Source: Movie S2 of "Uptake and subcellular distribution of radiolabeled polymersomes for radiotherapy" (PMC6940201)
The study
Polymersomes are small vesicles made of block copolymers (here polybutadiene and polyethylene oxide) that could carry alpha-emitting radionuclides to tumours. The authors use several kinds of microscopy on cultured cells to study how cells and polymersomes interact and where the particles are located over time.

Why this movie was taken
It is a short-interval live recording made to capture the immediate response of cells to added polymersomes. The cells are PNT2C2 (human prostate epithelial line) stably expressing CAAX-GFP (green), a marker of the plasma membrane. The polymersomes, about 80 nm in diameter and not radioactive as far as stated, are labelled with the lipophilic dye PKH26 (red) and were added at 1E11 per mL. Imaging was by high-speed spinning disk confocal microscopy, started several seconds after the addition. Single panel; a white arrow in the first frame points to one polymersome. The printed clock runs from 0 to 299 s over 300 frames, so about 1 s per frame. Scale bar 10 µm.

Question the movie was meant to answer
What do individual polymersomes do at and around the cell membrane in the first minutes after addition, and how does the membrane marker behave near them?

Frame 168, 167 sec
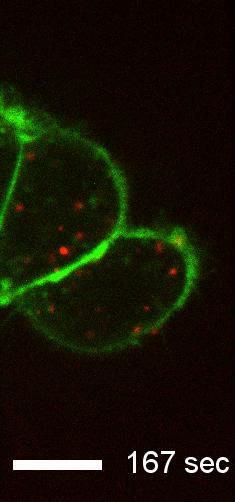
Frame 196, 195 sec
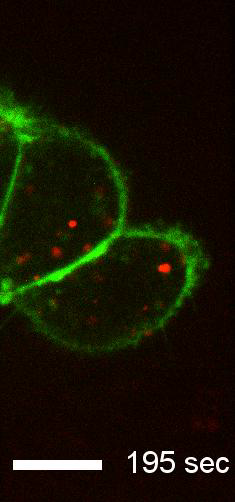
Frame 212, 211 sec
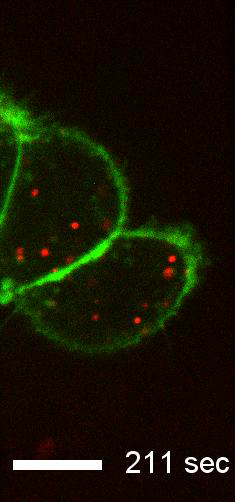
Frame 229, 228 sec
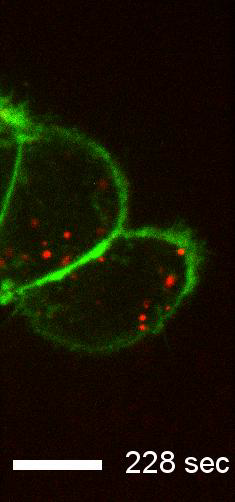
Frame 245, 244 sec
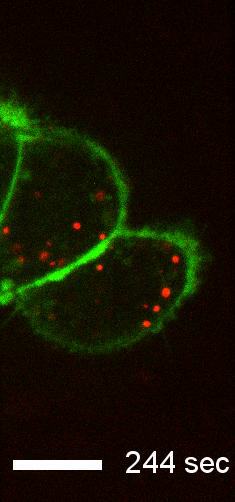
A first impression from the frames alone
One small dim PKH26 spot barely moves for about 145 s while larger carriers pass around it. Seen: a small dim spot appears at essentially the same place in nearly every sampled close-up from 153 to 299 s, within about 0.3 µm. Around it carriers meet, form the temporary convoy and travel 1-2 µm. The notes caught parts of this (a spot that stays put at 244-258 s and a dim remainder after two small carriers overlapped at 228 s) but did not join them into one long-lived site. Established: at the notes' diffusion estimate of about 0.01 µm²/s, free wandering in the plane over 145 s would cover about 2.4 µm. Inference: the smallest, dimmest particle is the least mobile, opposite to size-dependent drag, so it is probably anchored. Candidates are a cytoskeletal or ER tether, a clathrin plaque, or a particle on the cell's lower surface or the glass seen in the section.

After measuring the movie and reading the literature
One dim polymersome spot stays put for minutes
One faint spot among many moving fluorescent nano-vesicles arrives halfway through the movie and then hovers within a few tenths of a micrometre of one place for about two and a half minutes, most likely an ordinary vesicle held in place, although this happens only once and what holds it was not tested.

Two tests that the claim needs could not be run: there is no z-stack to place the spot, and no marker for whatever holds it. A third, repetition, came out against it: in Movie S3 none of 26 dim tracks away from the membrane-rich areas was still.

What remains is a sound observation of one particle. In the lower cell a dim red spot comes into view at frame 151, slightly blurred, slides about 0.3 µm in ten seconds, sharpens, and stays to the end of the movie. It was linked in 150 of 150 frames. From frame 160 its rms radius is 0.12 µm and its net displacement 0.18 µm, and its mean squared displacement shows no sustained growth. It is 1 of 31 long tracks; the next stillest has about four times its 20-second displacement squared and the median about twenty times.

It is not an imaging fault. A defect would not arrive late and drift in, the kymograph shows no relay of visitors, and the cell edge does not share its small excursion. The file is block-compressed and the spot lies near a block edge, but injected dim spots that moved were tracked faithfully there.

The explanation is only partly supported. Confinement is seen; anchoring is inferred. The sharp focus and the 2.35 µm gap to the membrane outline favour a compartment inside the cell. In S3, however, 14 of 15 still tracks lie within 1 µm of the brightest membrane marker, so a particle on the upper or lower membrane remains a serious rival. Green light at the spot is raised, but in the same proportion to red as in other interior spots, so it decides nothing. The idea that the smallest particle is the least mobile does not hold as stated: this is not the dimmest long track, and long tracks here show no relation between brightness and mobility; shorter tracks and S3 show a weak one that selection could produce. Passing carriers leave no step in its total light, which does fluctuate by about a third.

The source paper describes brief pauses in four particles over 30 seconds, not a particle held for minutes. The nearest known result is an endosome study in which some trajectories jiggle in one place throughout (PMC8394768); tethering to the ER or actin is a known cause, untested here. The only new element is the cargo. One particle in one cell supports no rule about polymersomes.

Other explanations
(1) Particle on the upper or lower plasma membrane (clathrin plaque included) or on the glass, in or near the section: 0.30. For: it came in from out of focus; 14 of 15 still tracks in S3 are at membrane-rich areas. Against: sharp focus (sigma about 0.18 µm), thin membrane outline, and no other persistent red spot outside the cell. Not excluded without a z-stack.
(2) Detector defect or compression pinning: <0.02. Absent before frame 151 and drifts in. The movie has an 8-px block grid and the spot lies near a block edge, but synthetic dim spots moved 1 µm across that grid phase were followed with correlation 0.99, and D=0.01 walks returned their true MSD. Static bias 0.1-0.3 px. Caveat: the original compression could only be imitated.
(3) Different particles visiting in turn: <0.03; the kymograph is continuous.
(4) Dye or cargo from passing carriers: not supported. Peak amplitude rose from about 90 to 140 around 215-250 s, beginning before contact. Integrated flux is not constant: medians 1,753, 2,047, 1,478 (185-215 s), 2,059, 2,113, 2,046, 1,949, 1,806. Its one rise falls at about 215 s, before the carrier contacts at 227-242 s, so focus change is likelier.

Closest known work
Nearest: PMC8394768 (opened): some endosomes 'jiggle around in one position for the whole measurement time', classed as slow by a 0.25 µm maximum-excursion cut; slow ones stay longer in view. Same behaviour and scale; differs in cargo and marker. PMC8316374 (opened): SNX19 ties endolysosomes to the ER; static and confined classes; same behaviour with a mechanism, which is untested here. PMC3167862 (opened): endosomes alternate runs and stationary rests. PMC2533098 (opened): myosin-Vb as an actin tether for peripheral endosomes. PMC5706250 (abstract only): PBd-PEO polymersome uptake, no tracking in the abstract. What is left as new is only the cargo: one polymersome-labelled spot. Six searches found no polymersome tracking study with an immobile case.

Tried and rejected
Rejected: compression pinning, fixed detector defect and relay of visitors, shared cell drift, flux gain on carrier contact. Not upheld: 'smallest and dimmest is least mobile'. In the 31 long tracks peak vs 20-s MSD gives rho 0.16, p 0.39. In 109 tracks of at least 12 frames peak vs 5-s MSD gives rho 0.29, p 0.002, median 0.14 dim vs 0.22 bright (p 0.017); S3 long tracks give rho 0.36, S4 rho -0.03. These weak trends are open to selection (faint mobile spots are lost sooner) and, in S3, to the edge location of still spots. Against uniqueness: 3 short, very faint tracks (17-21 frames, peak 35-43) have lower 5-s MSD than this spot; their sites show no clear lasting spot, so they are probably noise. Green coat test: uninformative.

